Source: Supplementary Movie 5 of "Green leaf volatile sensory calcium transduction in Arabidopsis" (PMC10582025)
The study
The authors expose intact Arabidopsis plants to volatiles from damaged plants, or to single pure volatile compounds, and film cytosolic calcium in the leaves in real time.

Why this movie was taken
It is part of a test of individual volatiles, here (Z)-3-hexenal (Z-3-HAL), a six-carbon green leaf volatile. A roughly two-week-old Arabidopsis (accession Col-0) expresses the calcium sensor GCaMP3 (green, brighter when cytosolic calcium rises). It is filmed by wide-field fluorescence microscopy. In the described method, 10 µl of Z-3-HAL solution (3.0 M stock in DMSO) is put in a small cut plastic tube 5 mm from the tip of leaf 1; in the matching figure 0 s is when the solution is applied. No label in the frames marks leaf 1 or the tube. Single panel; the printed clock runs from 0 to 1148 s over 311 frames, about 3.7 s apart if evenly spaced. No scale bar is seen in the first and last frames. The meaning of colours other than green is not stated.

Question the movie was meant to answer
Does leaf calcium change during exposure to this volatile, and if so, when and where?

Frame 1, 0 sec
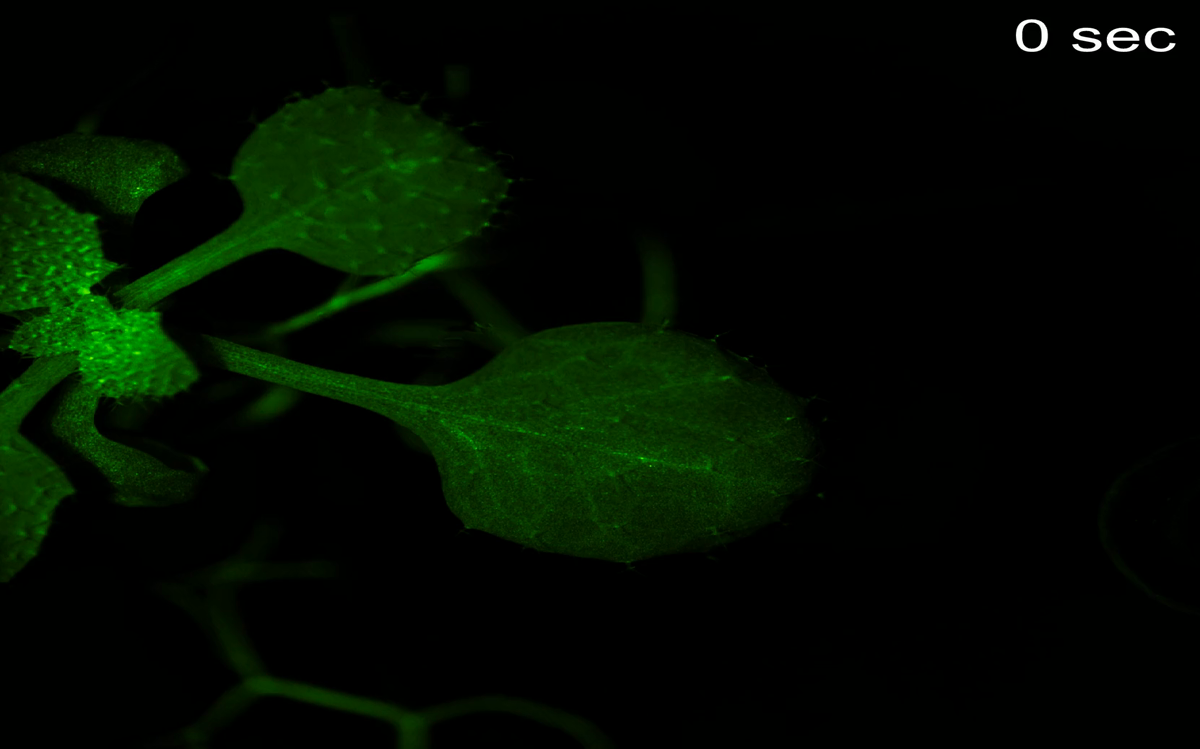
This young Arabidopsis rosette is close to rest, with low cytosolic calcium across its two expanded leaves. Plant cells normally hold free cytosolic calcium near 100 nM by pumping it into the vacuole, ER and cell wall space, so opening calcium channels can quickly turn a stimulus into a signal. GCaMP3 reports such a rise as brighter fluorescence.

The two expanded blades are dim and fairly even, with no bright patch or advancing front; the midrib and some side veins stand out slightly, as do trichomes and their bases on the smaller one. A small smooth leaf near the rosette centre, probably a cotyledon because it shows no trichomes, is the exception: its outward end is brighter than the rest of it, perhaps calcium still raised from earlier handling. The youngest leaves at the rosette centre are brightest, probably because their small, cytoplasm-rich cells pack in more sensor; with a single-wavelength reporter, this need not mean higher calcium. Each region is therefore best compared with its own baseline.

Damaged leaves make Z-3-HAL from membrane fatty acids within seconds to minutes. Here an intact plant receives it as vapour, which could enter through stomata or dissolve into the cuticle. The large leaf pointing away from the rosette may be leaf 1, and the faint arc beyond its tip may be the tube. If so, and if the plant senses the compound, calcium should rise first near that tip.

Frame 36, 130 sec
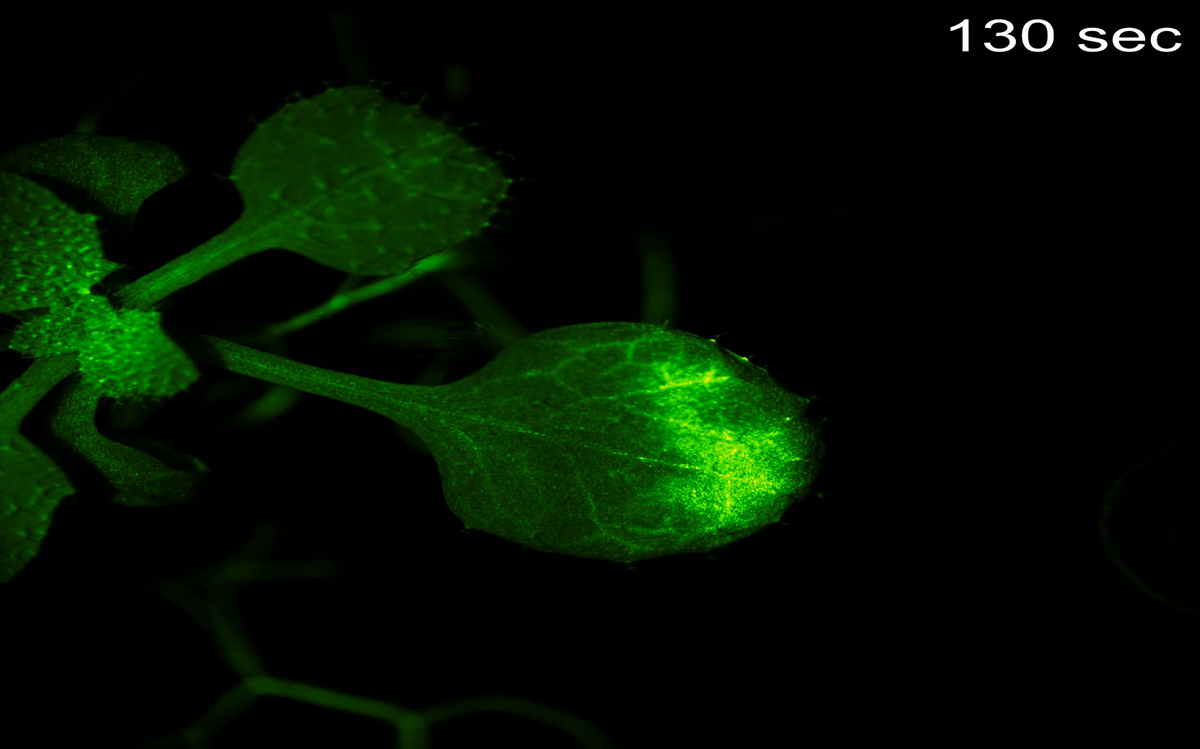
The distal cells of the large leaf are raising cytosolic calcium, strongly and locally, so the plant is detecting the volatile. GCaMP3 stays near baseline at 22 s, gives faint speckles and fine veins at the tip by 44 s, then brightens steeply to about five times its starting level; by 130 s an irregular band spans much of the distal third. This tip-first order supports the guess that this is leaf 1, facing the source.

Vapour should cross 5 mm of air within seconds, so the lag probably reflects evaporation, entry through stomata or cuticle, and build-up to a threshold that opens calcium channels. A second focus at a side vein near the margin brightens before merging with the tip patch, which suits uneven vapour uptake better than a single cell-to-cell wave, though both may contribute.

Veins also brighten modestly beyond the patch, perhaps an early vascular response. The petioles and young central leaves stay near baseline, and the second expanded leaf has barely begun to lift at its distal veins, so no plant-wide signal is visible yet. The small smooth leaf instead loses about a quarter of the signal at its outer end, so that end was probably still recovering from an earlier stimulus when filming began.

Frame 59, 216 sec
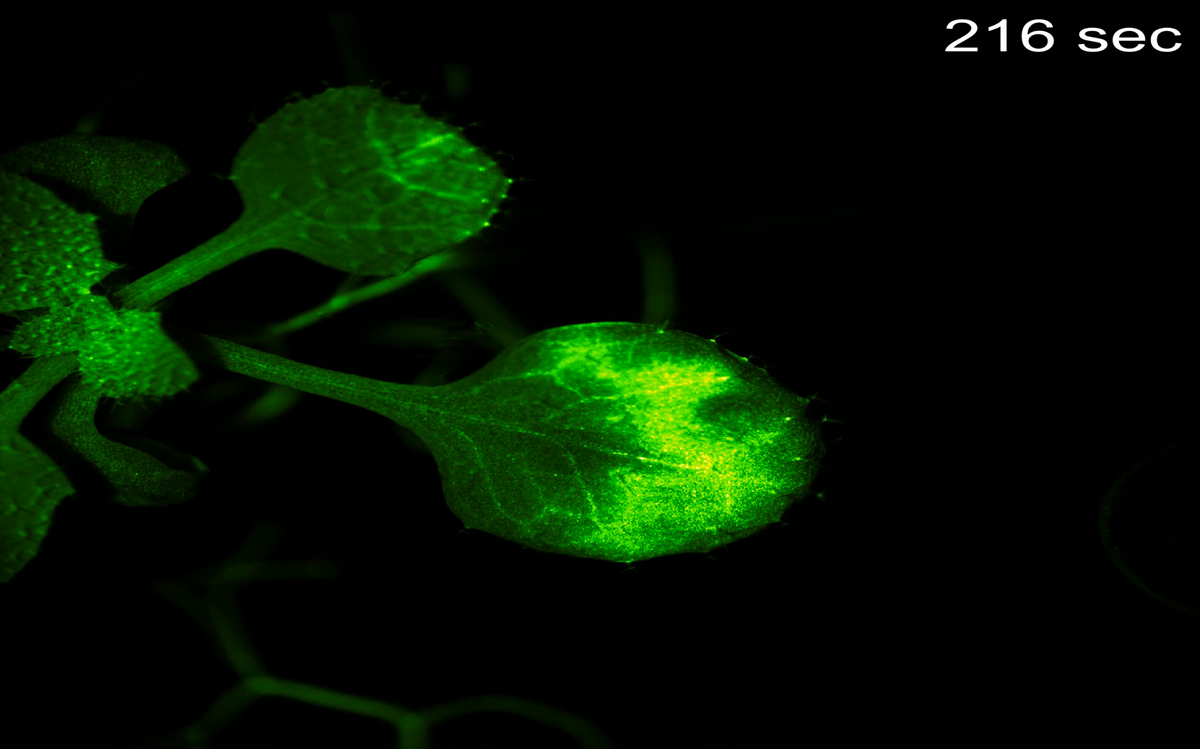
More leaf tissue is being recruited while the very first responders begin to calm: the calcium rise moves baseward in the large leaf and starts in a second one. In the large leaf, the responding band broadens steadily over these 86 s, reaching past the middle of the blade. It extends farthest toward both margins, where side veins brighten before the tissue around them, while cells beside the basal midrib stay low. The slow, uneven spread fits rising vapour dose and local uptake. Wound-triggered vascular calcium waves in Arabidopsis run far faster, about 100–500 µm/s, but diffusion-like local waves start near 10 µm/s (PMC9586480), so slowness alone does not exclude relay between cells.

In the neighbouring leaf, veins in the distal half brighten from about 130–145 s, roughly 20–40 s before the tissue between them, and spots along its toothed margin follow. Its petiole and the large leaf's petiole stay near baseline, so airborne volatile probably reached it directly.

The large leaf's tip is already past its peak and has lost about a sixth of its signal. A distal notch beside the first vein focus had risen about threefold by 130 s and has since lost a third or more, so its cells did respond and are now calming early. Calcium removal would explain this, but injury could also lower sensor signal.

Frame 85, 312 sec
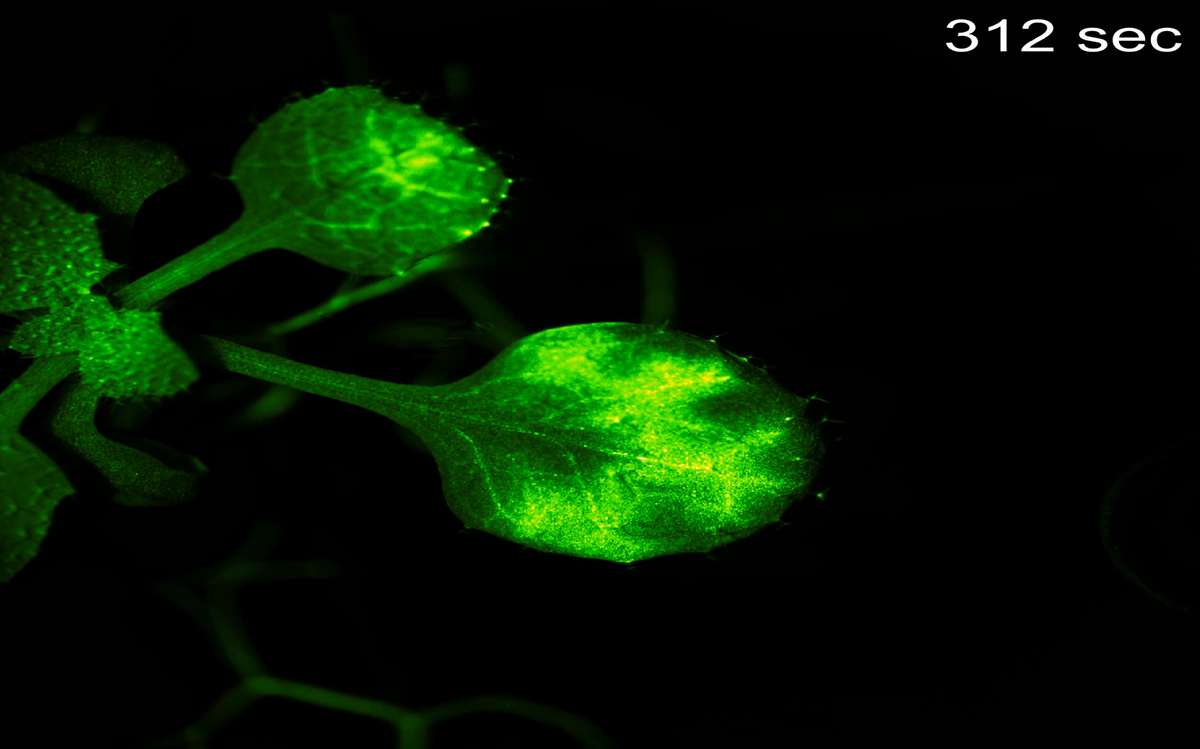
The calcium response has become a travelling zone in the large leaf: cells nearer the base are switching on while some that responded earlier calm down. Along both margins the rise advances baseward, by roughly a sixth of the blade length on the side farther from the second leaf and somewhat less on the other. Basal side veins there brighten before the tissue beside them, but cells around the basal midrib stay low. Vapour may reach the edges more readily, with veins relaying some of the signal.

Behind this front, a patch near the distal margin that was bright at 216 s has lost about 40% of its signal. Calcium pumps and exchangers probably clear the ion once channels close, although cell injury could also lower sensor signal. The earlier notch stays dim but above its level at 0 s, the same rise-and-fall course a little ahead in time.

In the second leaf, GCaMP3 spreads from distal veins into surrounding tissue, and marginal spots intensify. Both petioles and the young central leaves remain near baseline, still favouring direct exposure over signalling between leaves. The small smooth leaf has finished dimming and sits at its lowest level.

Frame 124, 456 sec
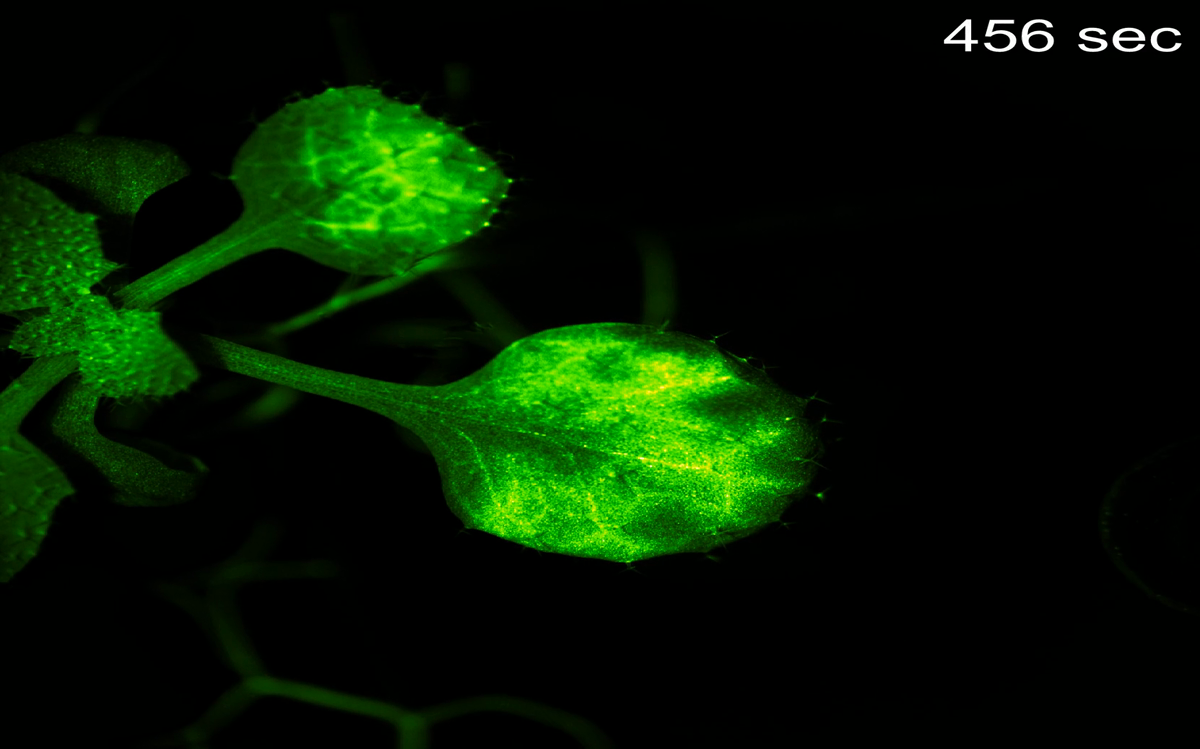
The calcium response is now widespread in both exposed leaves, while its early peaks soften. In the large leaf, the rise keeps creeping baseward along both margins and inward toward the midrib, only a short distance in 144 s. Cells flanking the basal midrib brighten slightly but remain the lowest part of the blade outside the dim distal patches. Such slow spread fits continuing vapour uptake better than a fast vascular wave.

Tissue between the side veins of the distal half fades slightly while those veins stay bright, so vein-associated cells probably have longer calcium entry or slower removal. The distal notch stays dim, showing no second rise although the source is probably still present; desensitised channels or cell injury could explain this.

In the second leaf, GCaMP3 extends from the distal focus across most of the blade, with basal side veins brightening and dimmer islands left between them. Marginal spots, perhaps trichome bases, now line more of the edge. The outer end of the small smooth leaf has turned from dimming to a slow climb, regaining its level at 0 s, which may be the start of a response in a third leaf. The petioles and central leaves still show no clear rise.

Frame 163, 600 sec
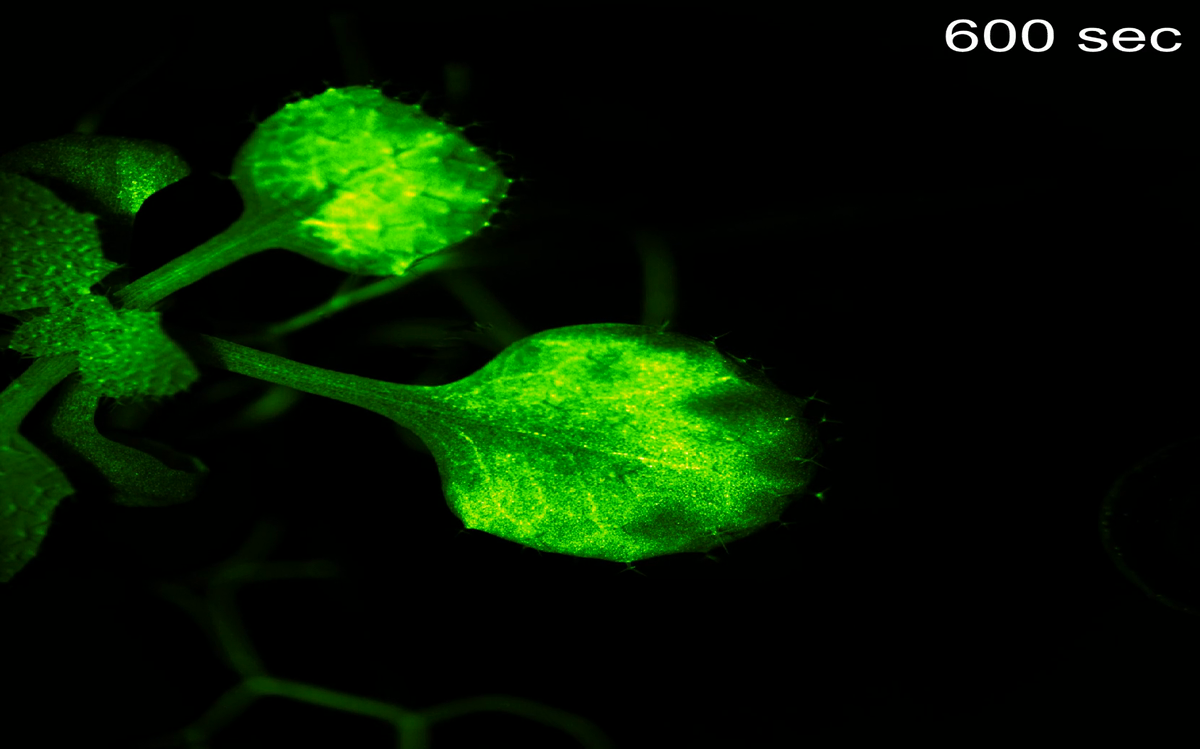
The calcium response now takes hold in a third leaf, while the first tissue to respond in the large leaf keeps calming. The small smooth leaf near the rosette centre, probably a cotyledon since it lacks trichomes, turns its slow climb steep from about 526 s, with GCaMP3 speckles spreading at its outward-facing end to nearly three times its lowest level. The petioles show only a faint lift, so the outward order, large leaf to second to third, still favours spreading vapour.

In the second leaf, tissue between the veins fills in steeply, most strongly in the half facing the large leaf, around the basal side vein that lit earlier. Veins there stand out less because their neighbours have caught up, though they have not themselves faded.

In the large leaf, cells flanking the basal midrib finally rise, while the dim distal zone widens across the tip. Recovery or injury remains possible. One cell-sized spot on the petiole edge at the blade junction flares from about 460 s, peaks around 490–515 s and lengthens along the edge before fading by about 550 s. It probably began in one cell and passed to a few neighbours, so short-range relay is possible in this tissue.

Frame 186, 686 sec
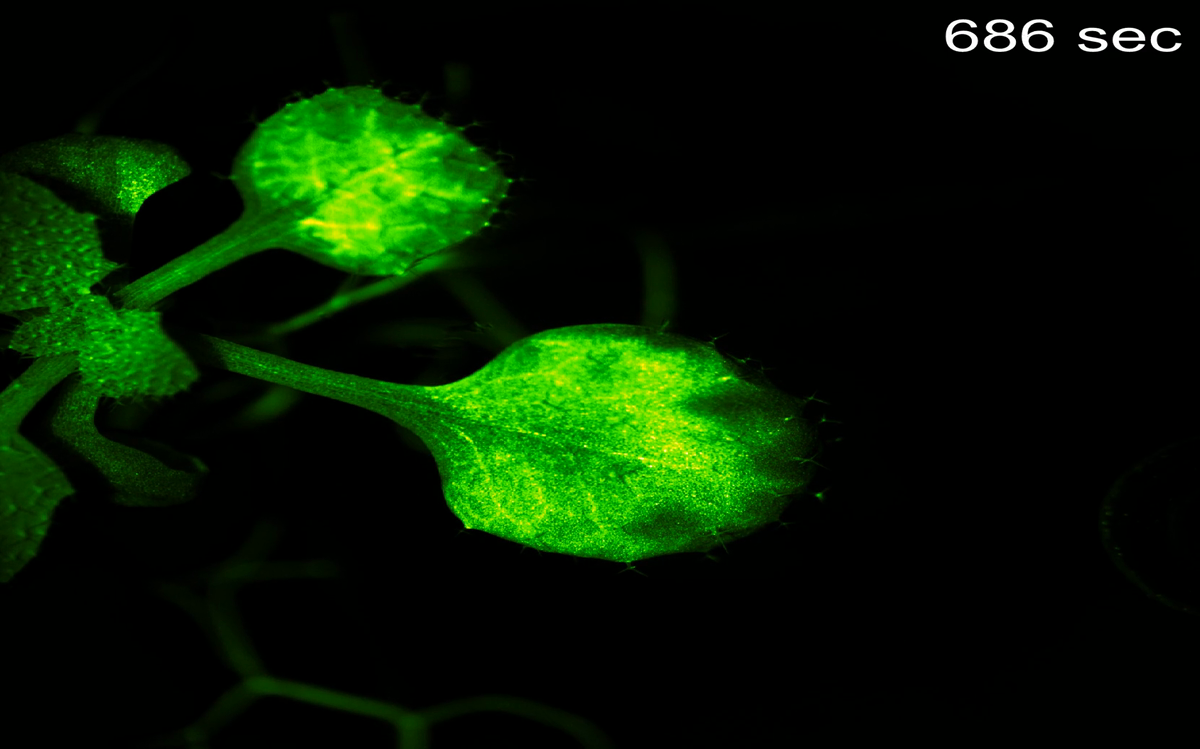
The second leaf is passing its calcium peak: cells between its veins calm down while tissue along the midrib and side veins stays high. GCaMP3 fades gradually over these 86 s in the distal and outer parts of the blade, so the vein network stands out again; the strong patch facing the large leaf softens but persists, and tissue nearest the petiole is still rising. The petioles hold steady, so bleaching is an unlikely cause. This leaf now resembles the large leaf at 456 s. Vein-associated cells may keep channels open longer or clear calcium more slowly, though some thin lines beside the veins remain dark.

The large leaf is evening out. Cells flanking its basal midrib rise by about a quarter, the middle of the blade edges up to its highest level, and the proximal margins hold, while the distal zone keeps fading and shows no second rise. The third leaf's outer end rises a little further and then levels off, and the young central leaves show no clear response.

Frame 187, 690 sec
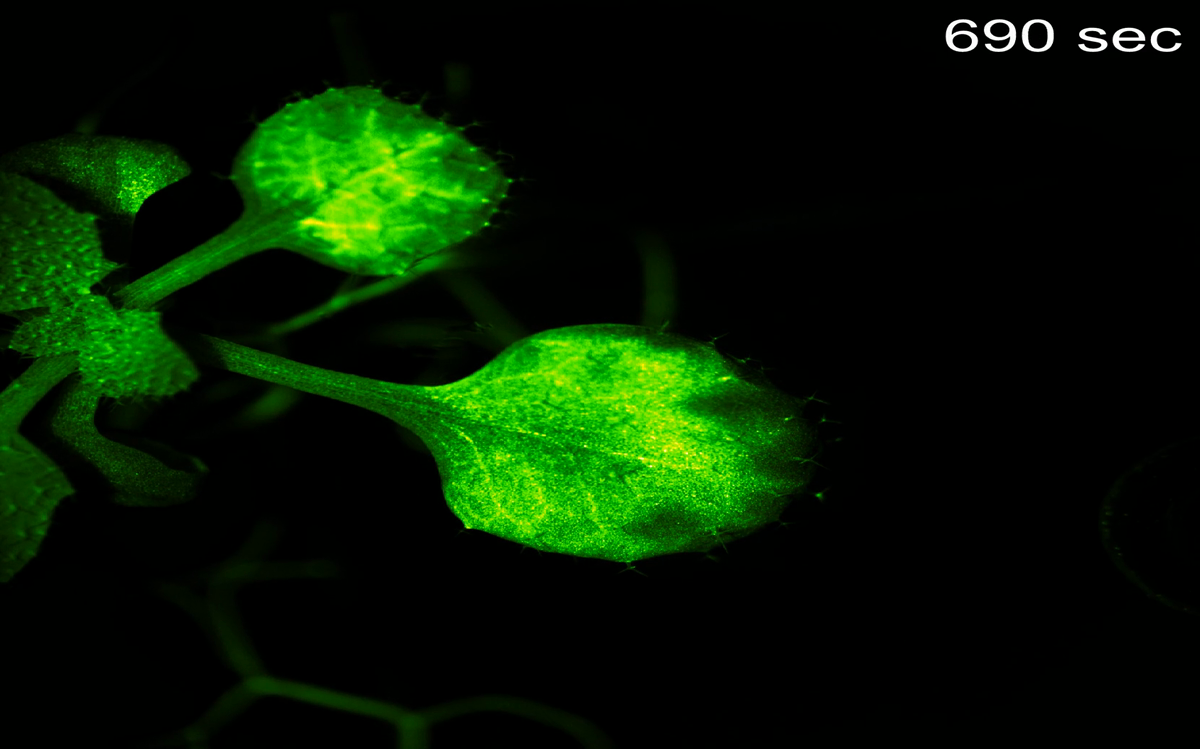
The calcium pattern holds steady across these 4 s: no leaf cells visibly start a new rise, and none drop on their own. Brightness steps down by about 1–4% everywhere at once, including in the young central leaves, which have shown no response, so this is an imaging step and not calcium being cleared. In the second leaf, the midrib, side veins and the strong patch facing the large leaf keep their relative GCaMP3 levels. In the large leaf, the raised middle of the blade, the lower cells flanking the basal midrib and the dim distal zone also keep the same pattern.

This fits the gradual changes of the preceding minute and a half. Cytosolic calcium in raised cells is probably held by continuing entry almost balanced by pumps and exchangers, so levels drift over tens of seconds. Wound-triggered vascular waves in Arabidopsis can travel a visible distance in a few seconds, and no such front appears here. So short an interval cannot separate recovery from injury in the distal zone.

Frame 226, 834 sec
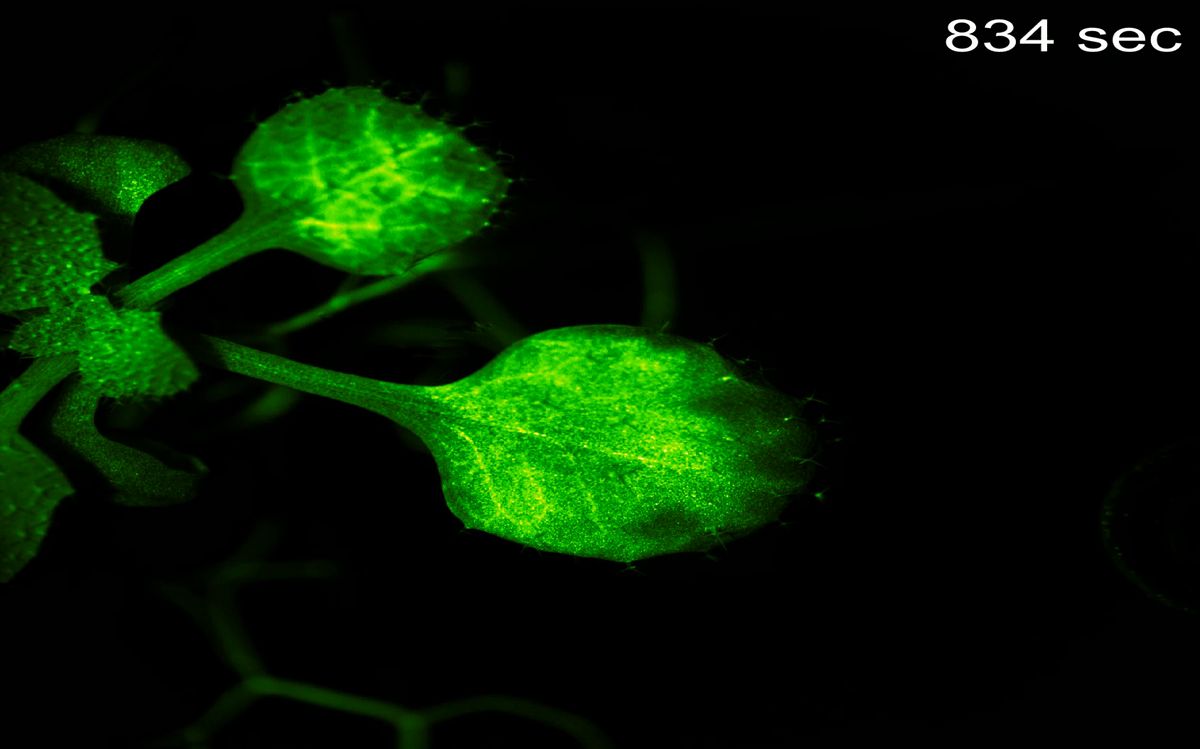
The calcium response is winding down from the exposed side while the last blade tissue in the large leaf joins in. Mid-blade cells bordering the dim distal zone lose about a quarter of their GCaMP3 signal over these 144 s. Meanwhile cells at the blade base, beside the basal midrib and side veins up to the petiole junction, rise slowly, so the leaf's peak has shifted baseward. Early responders thus calm first, as expected if each region runs its own rise and recovery after local vapour uptake. The petiole stays near its earlier level, with no sign of the rise continuing toward the stem.

In the second leaf, tissue between the veins keeps falling, including the patch facing the large leaf, while midrib and side veins fade somewhat less. This supports prolonged vein-associated signalling. The third leaf's outer end softens too.

The distal zone shows no second rise and is settling toward its level at 0 s. Falling vapour supply, desensitised channels or calcium removal could each explain the decline; injury remains possible at the tip.

